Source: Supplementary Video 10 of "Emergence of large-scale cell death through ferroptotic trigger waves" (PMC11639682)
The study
The authors ask how the death of many cells is organised in space and time. They study ferroptosis, an iron- and lipid-peroxidation-dependent form of cell death, in cultured human cells and in the developing chicken hindlimb.

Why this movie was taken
To follow cell death live in a whole embryonic limb. A Leghorn chicken hindlimb was dissected at stage HH31 and cultured ex vivo at 35 °C in medium with the nuclear dye siR-DNA (5 µM); no inhibitor is mentioned for this movie. The limb was glued down at its far proximal end, with a cover glass over the distal region. The single colour is siR-DNA fluorescence, shown cyan to white; the authors use an increase in it as their cell death reporter. The methods give one image every 1.5 h; the clock (yellow, hours) reads 45.4 h at the end. A title card comes first. Left: the limb, scale bar 500 µm. Right: magnified view of the dashed box, scale bar 200 µm.

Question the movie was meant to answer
Where and when does nuclear dye fluorescence change in the limb during culture, and how does any change develop over time?

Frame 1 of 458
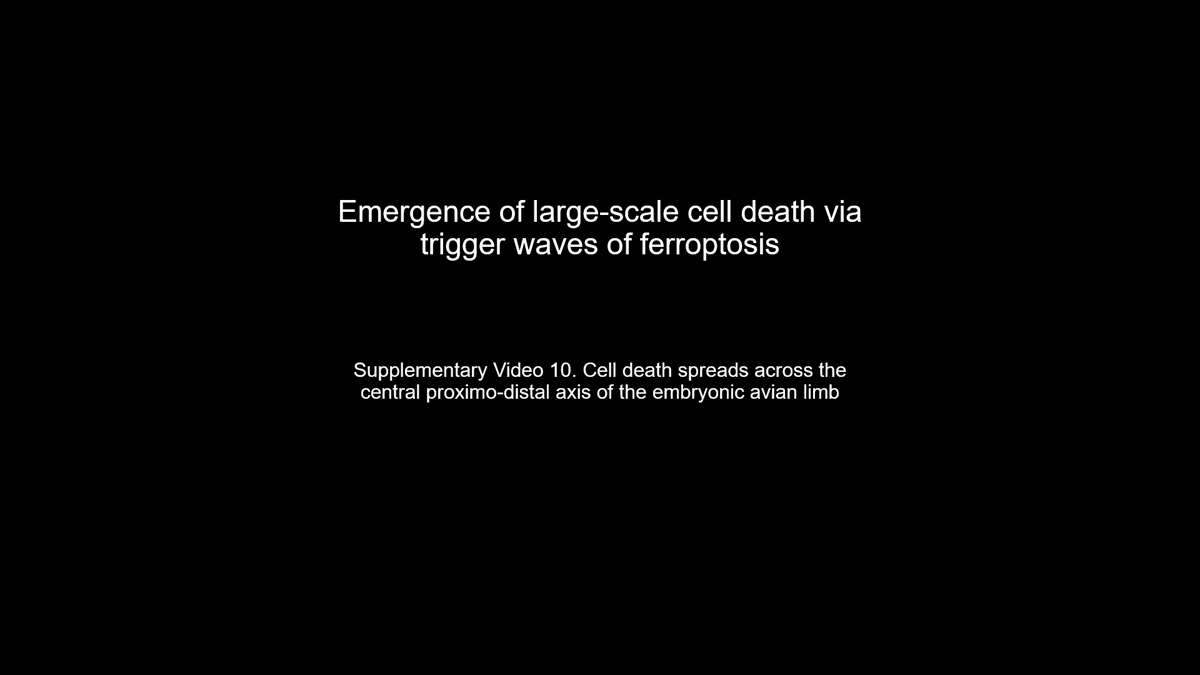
The system is a chick hindlimb at HH31, about a week into development, when mesenchyme laid down earlier is differentiating into cartilage rods, muscle masses, tendons and connective tissue, all under a thin ectoderm and fed by blood vessels and nerves. Limbs of this age are known to remodel partly by cell death, classically the apoptosis that clears tissue between the digits. Ferroptosis works differently: iron drives peroxidation of polyunsaturated membrane lipids, normally held down by GPX4 and glutathione, until the plasma membrane fails. Because peroxidation can feed on itself and pass to neighbours, it could in principle travel as a wave that does not fade with distance.

The dissected limb has lost its circulation and depends on diffusion from the medium, so culture stress is a possible contributor to any death seen. siR-DNA enters living cells and binds DNA; brightening probably reflects greater dye access or retention, or chromatin condensation, as cells die. It reports death, not which kind, and no inhibitor is mentioned here to separate them.

No tissue is visible yet: this frame is a title card, which states the authors' conclusion that death spreads along the central proximo-distal axis. The limb's starting state remains to be seen.

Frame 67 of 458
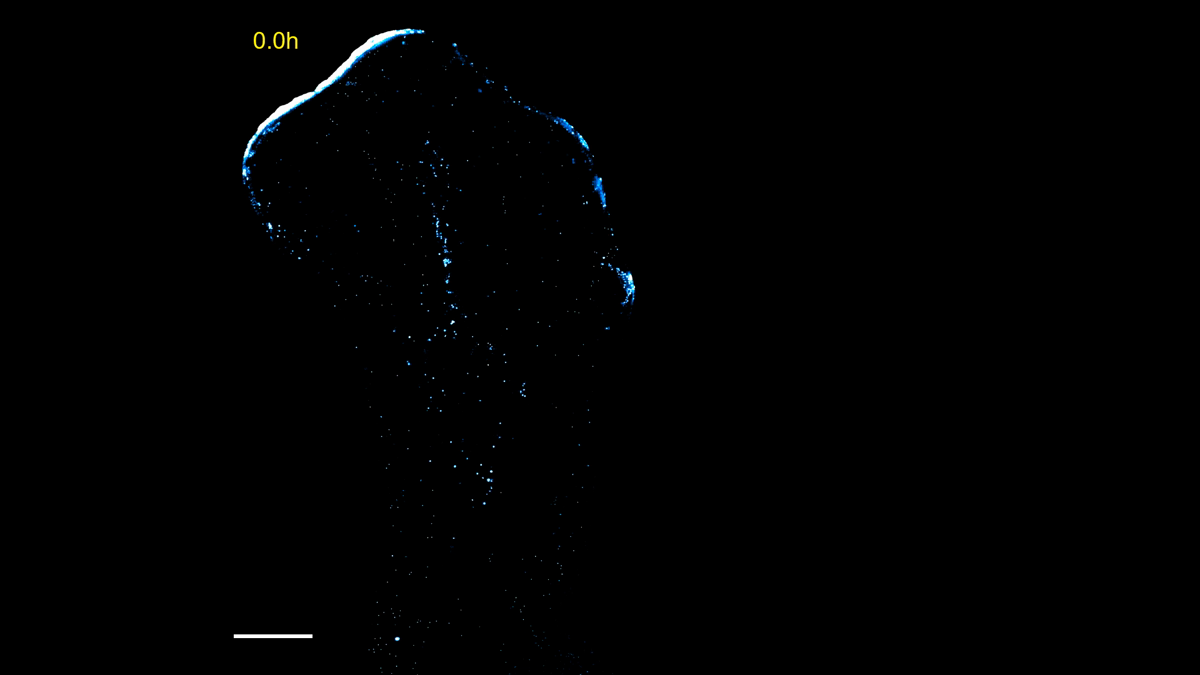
At the start of culture most of the limb is probably still alive: cells across the broad foot plate and the shank stay near-dark, with only scattered siR-DNA-bright nuclei. This is the baseline, so nothing can yet be said about spread.

Two groups of cells already stand out. A thin, broken file of bright nuclei runs for roughly a millimetre along the middle of the foot plate, parallel to the proximo-distal axis, and thins into scattered nuclei toward the shank. These are probably cells already dying in one central tissue, though the dye alone cannot say which tissue or which kind of death.

The limb margin is also bright, most strongly along one side of the distal edge and on a small side bulge, probably the first digit. Ectoderm there meets the dye first, is seen edge-on and may have been bruised in handling, so this rim is weaker evidence of programmed death than the central file.

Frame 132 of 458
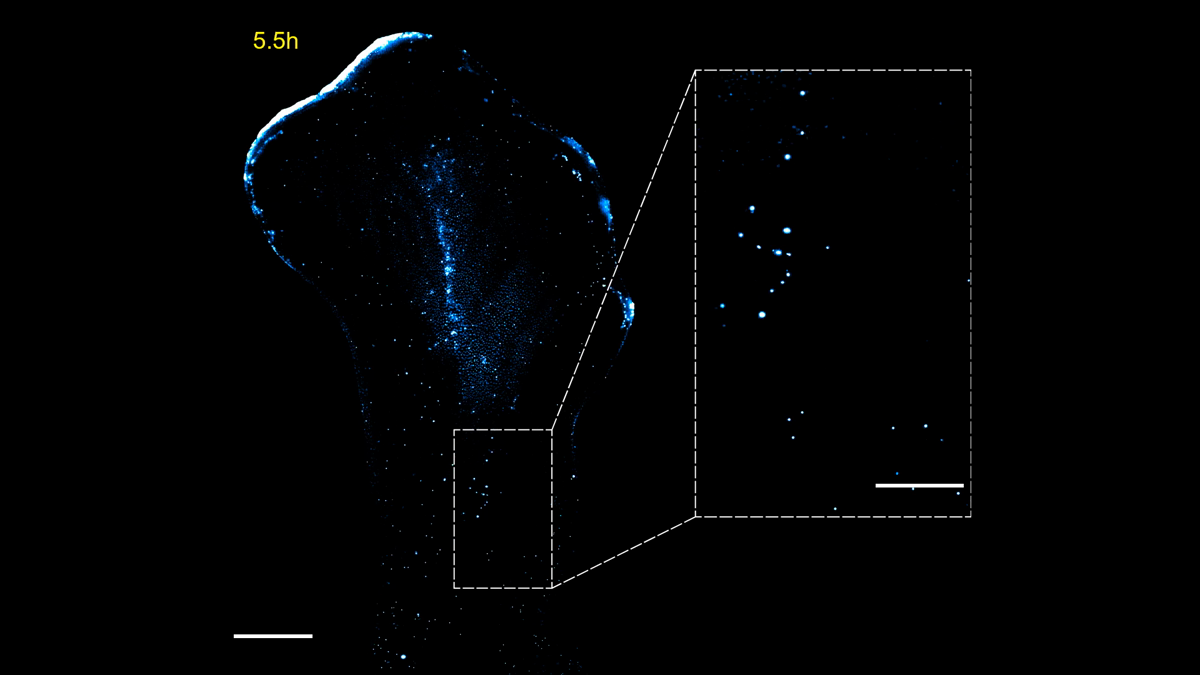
Dye labelling now reaches a much larger cell population: around the central file, hundreds of closely and evenly spaced nuclei have become dimly siR-DNA-positive. They appear by 2.7 h beside the file's proximal end, then extend distally along it and into a second lobe angled toward the presumed first digit. By 5.5 h the field spans well over a millimetre and stops just distal to the boxed shank region, where the same few bright nuclei persist.

Starting centrally argues against dye simply soaking in from the margin. These cells could be entering death together, perhaps with peroxidation passing between neighbours. But their nuclei are dim and regular, unlike the compact bright ones in the file, and brighten gradually without a sharp front. Living cells slowly loading dye, or a surface layer moving into focus, could look the same. Further brightening would favour death; a stable dim level would favour loading.

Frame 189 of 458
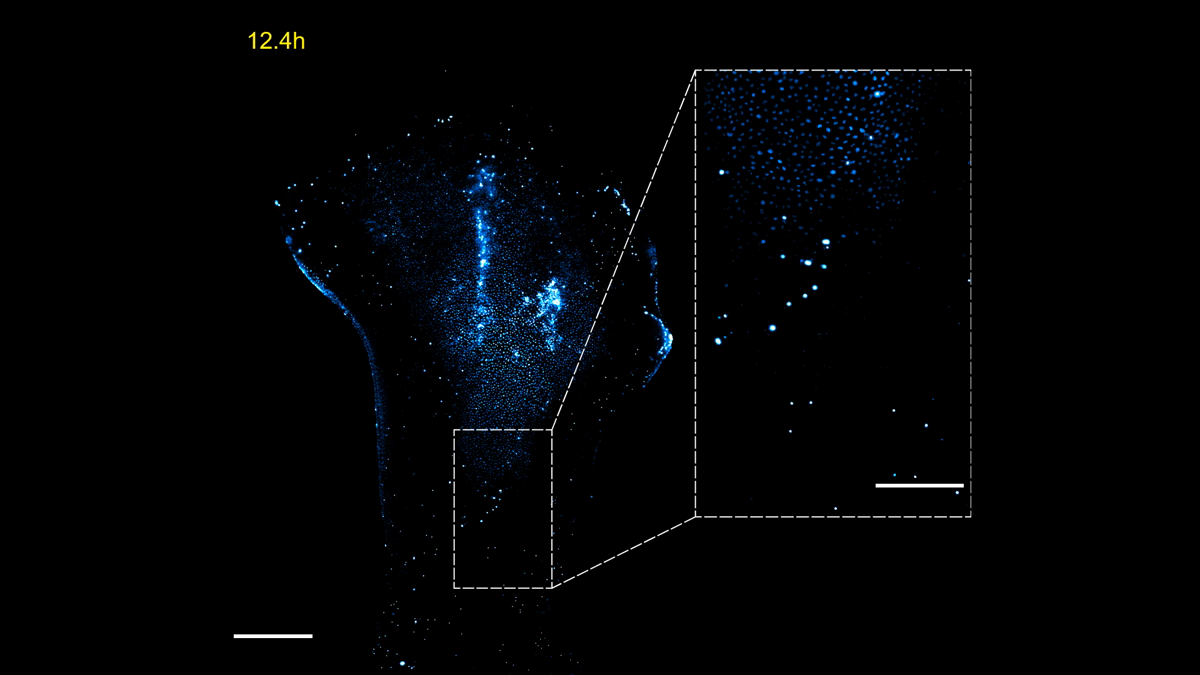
The weakly siR-DNA-positive population now recruits cells into the shank. Its proximal edge enters the box by about 6.9 h and reaches some 350-400 µm in by 12.4 h, passing nuclei that were dark before, so this is more than the limb's small drift. The edge is graded, slows after about 9.6 h, and the field also widens sideways across the foot plate. Ferroptotic waves in cultured cells run at several µm per minute at steady speed, so this slow, fading edge is not yet clearly such a wave. Most nuclei stay discrete and only modestly brighter, leaving gradual dye loading or changing focus possible.

A stronger candidate for death appears in the lobe toward the presumed first digit: a few bright specks at 11.0 h become a dense, clumped group by 12.4 h, with a tail parallel to the central file, which has itself brightened. Such local, near-synchronous brightening suggests cells dying together, by an unknown route.

The bright distal rim vanishes between 11.0 and 12.4 h, probably because damaged ectoderm detached or the edge left focus.

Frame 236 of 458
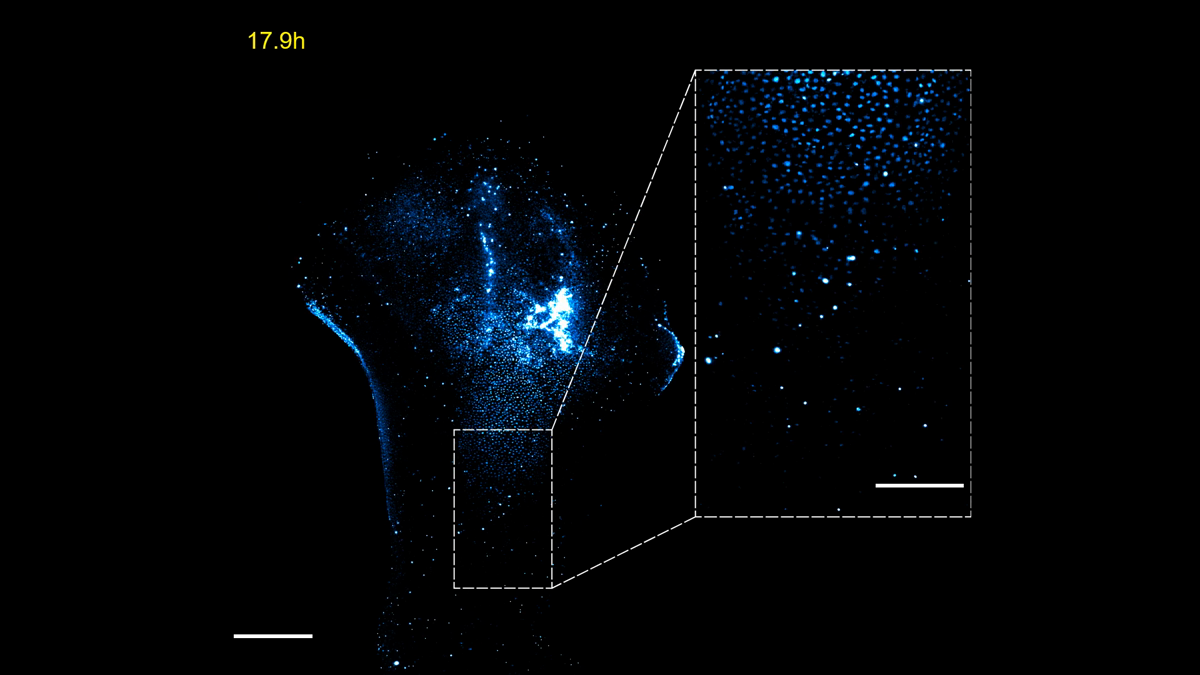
Death appears to intensify in one place more than it travels. The clump near the presumed first digit becomes a dense, branched mass of strongly siR-DNA-positive cells, mostly between 12.4 and 15.1 h, then holds its outline. Fast local recruitment that then stops suits a bounded, susceptible tissue, perhaps a vessel- or nerve-associated one, though the dye identifies neither tissue nor death route. A fainter arc extends distally from it, and a diffuse patch strengthens across the foot plate. The central file meanwhile thins into separate nuclei, probably as dead cells fragment, are cleared or leave focus.

In the shank, nuclei already labelled brighten, which modestly favours progressive death over stable loading. The field's graded edge, however, barely advances past the persistent bright cells, which themselves shift about 50 µm proximally and spread apart sideways. The foot plate also shortens, so part of the apparent spread is tissue deformation; a steadily propagating wave is still not evident here.

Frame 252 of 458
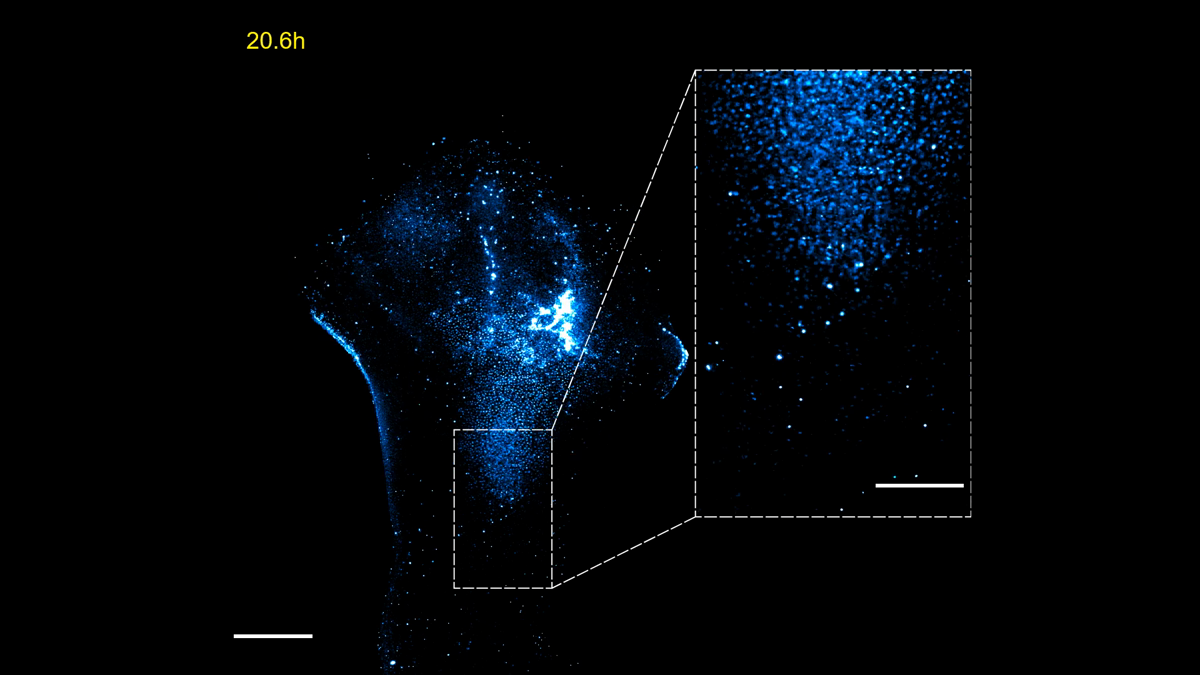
A second population of cells in the shank now becomes siR-DNA-positive, probably dying. Dense, irregular nuclei fill the gaps between the evenly spaced ones, first as a small central patch at the distal end of the box at 19.2 h, then by 20.6 h as a tongue about 300 µm wide reaching some 350-450 µm into it; the shank just distal to the box brightens too. Faint labelling rises within about an hour along some 500 µm of the axis, so this start looks more like cells failing together than like a travelling front. The proximal edge gains 140-280 µm in 1.4 h, depending on the brightness followed, or 1.7-3.4 µm per minute. That is below the roughly 5.5 µm per minute of ferroptotic waves in cultured RPE-1 cells, and two time points cannot separate travel from near-simultaneous brightening.

The persistent bright cells hardly move and their neighbours stay sharp, so neither deformation nor refocusing explains this easily. My earlier notes treated the shank field as one population; the regular nuclei are probably a surface layer, and this tongue a deeper, axially arranged tissue such as muscle, connective tissue or the cartilage rod itself. Passing peroxidation fits, but so does a shared response to poor oxygen or nutrient supply. The foot-plate clump, meanwhile, does not spread.

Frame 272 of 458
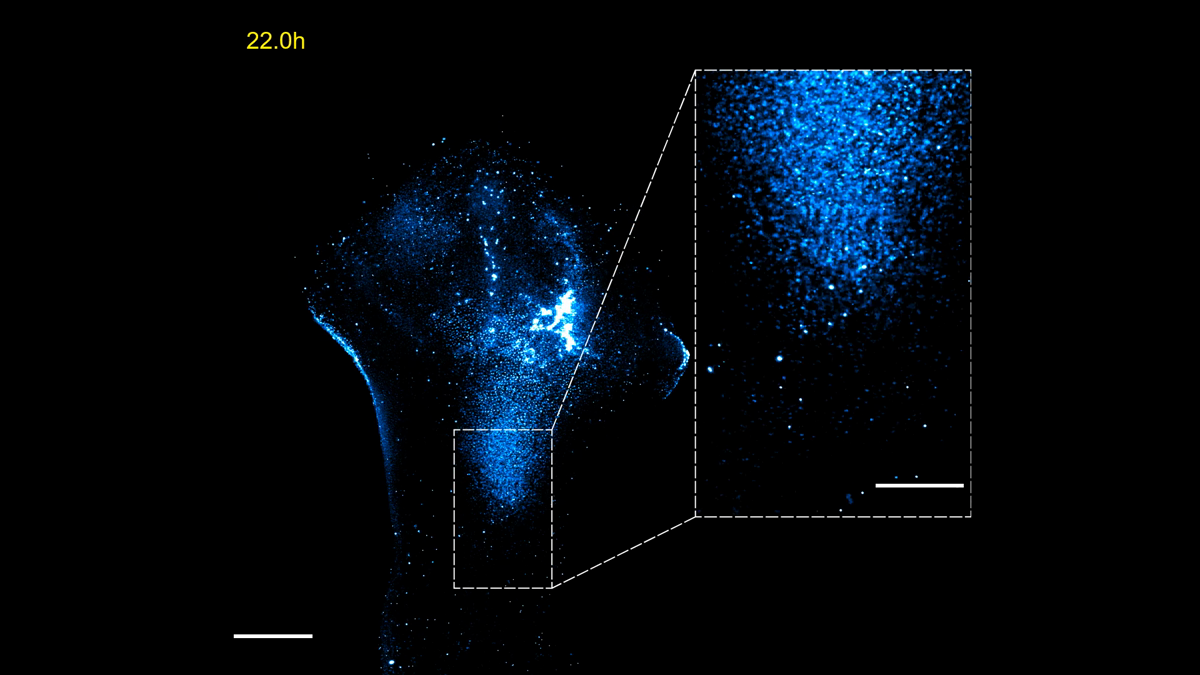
The dying population in the shank fills in while its proximal edge keeps advancing. Throughout the tongue, siR-DNA brightens sharply and nuclei crowd into the remaining gaps, and the tongue widens by roughly 50-60 µm on each side. This suggests that more cells, probably at several depths, are losing viability behind the edge. At the edge itself, faint labelling gains about 140 µm and stronger labelling about 75 µm, so a fringe of faint nuclei now surrounds and passes the persistent bright cells. Those cells stay almost still, so the tissue is not simply sliding.

That is about 1-2 µm per minute, slower than most of the brightening by 20.6 h suggested and several times slower than waves in cultured cells. A faint leading fringe with brightening behind it fits progressive spread from cell to cell. A staggered response to culture stress also fits. Labelling also strengthens in the shank distal to the box, so the change is not one-directional. The foot-plate clump remains confined.

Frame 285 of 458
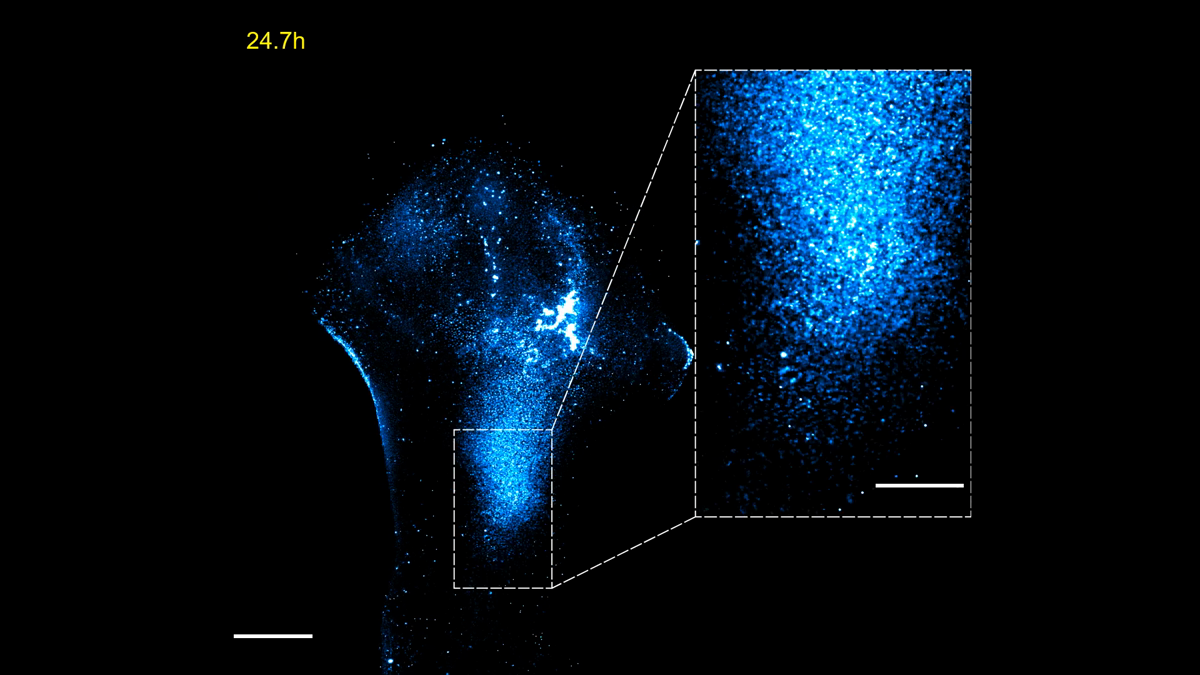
Cell death is now spreading proximally through the shank in stages: cells ahead become faintly siR-DNA-positive, then crowd and brighten as they join the dense tongue. The edge advances about 200 µm in 2.7 h, engulfing last frame's fringe, while a new fringe forms some 200 µm further proximally. Persistent bright cells shift only about 10 µm as the edge passes, so new cells are being recruited rather than tissue sliding.

The pace is near 1.2 µm per minute, much as in the last step. Such steady advance without loss of brightness fits peroxidation passing between neighbours, though a supply gradient could also stagger death. The front is four to five times slower than in cultured cells, perhaps because embryonic tissue is less primed.

Spread is not only axial: strong labelling also widens by roughly 70-100 µm on each flank and extends about 270 µm distally toward the foot plate. In the foot plate itself, the arc distal to the clump and the diffuse patch on the opposite side brighten by about a third. The arc does so along its whole length at once, not outward from the clump, which stays confined.

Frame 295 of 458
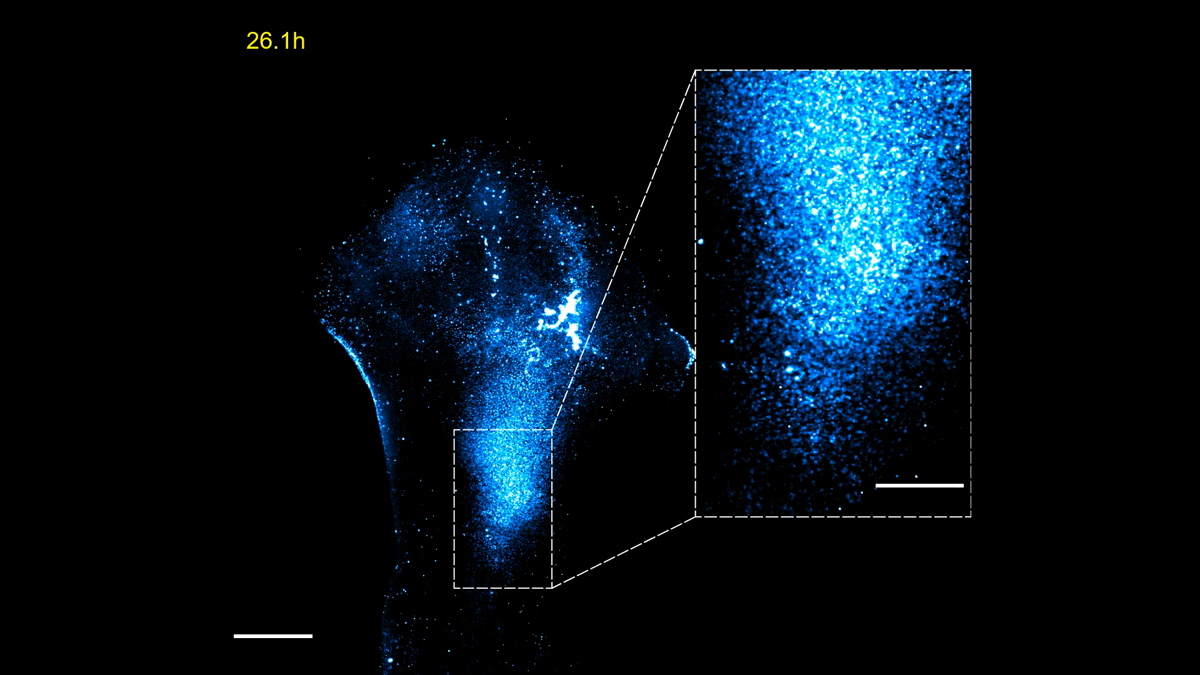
Cell death keeps moving proximally through the shank at about the same pace. By 26.1 h faint labelling has gained about 120 µm and intermediate labelling about 140 µm, or 1.4-1.7 µm per minute, so recruitment has now held near 1-1.5 µm per minute over three steps. Behind the edge, siR-DNA brightens and nuclei crowd the remaining gaps, so more cells, probably at several depths, are losing viability there.

The ground is gained mostly in a strip: the faint fringe becomes a denser strip about 250 µm long, running proximally past the persistent bright cells and narrower than the tongue behind. Those cells shift only about 10 µm, mostly sideways, so sliding does not explain the strip. Its narrowness suggests that death follows one axially oriented tissue or susceptible zone, whereas simple diffusion from a broad edge should advance more evenly. Peroxidation passing between neighbours fits a near-steady pace, but so does delayed death along a poorly supplied core, and sampling every 1.5 h limits how well the pace is known.

The clump in the foot plate still recruits no neighbours.

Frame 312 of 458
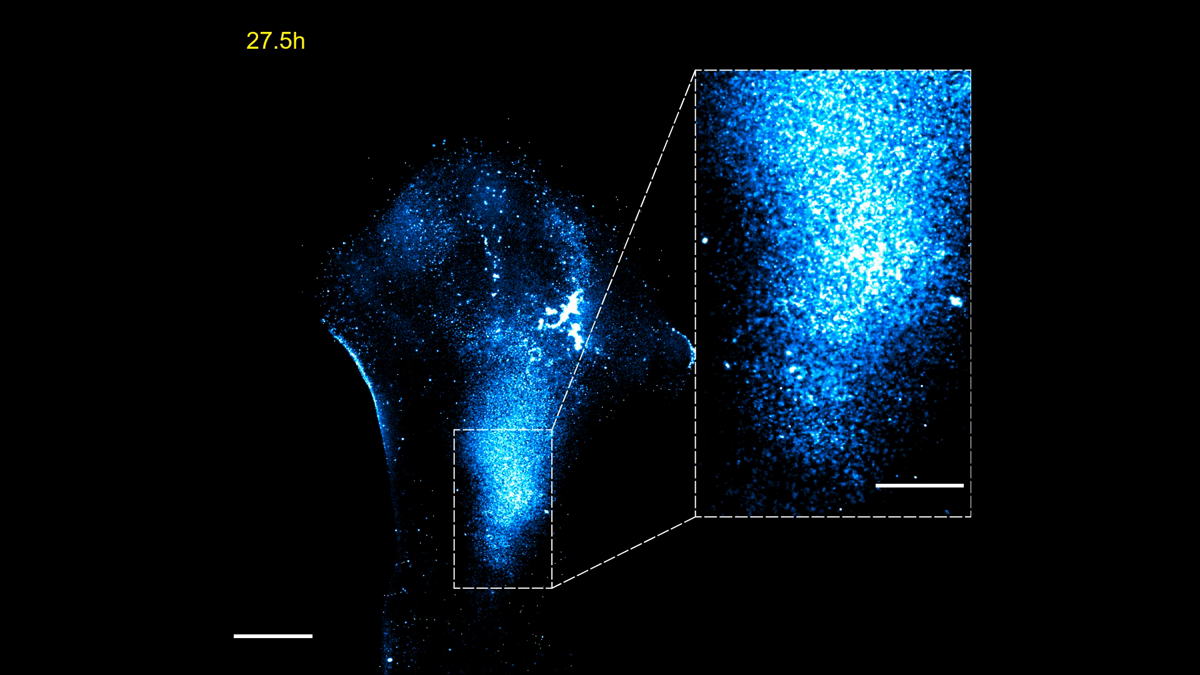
Cell death now slows at the leading tip on the axis while the tissue behind and beside it catches up. By 27.5 h the faint tip has gained only about 30-45 µm, yet stronger labelling moves some 100-140 µm proximally as nuclei crowd and brighten around and beyond the persistent bright cells, and the strip's edges advance by roughly 90-100 µm on either side of the axis. The persistent cells shift less than 10 µm, mostly sideways, so more nuclei are taking up dye where they stand.

This repeats the earlier sequence of sparse, faint nuclei followed by crowding and brightening, which suggests that cells at one level lose viability over hours rather than all at once. Peroxidation passing between neighbours could produce that, as could slow failure along a poorly supplied core. A step in brightness between broad tongue and narrow strip persists, perhaps because two tissues or depths differ in susceptibility.

A compact bright spot appears on the flank, possibly a few dying cells or debris, with no visible spread from it. The foot-plate clump remains confined, and its solid body is gradually thinning toward slender branches, probably as dead cells fragment or are cleared.

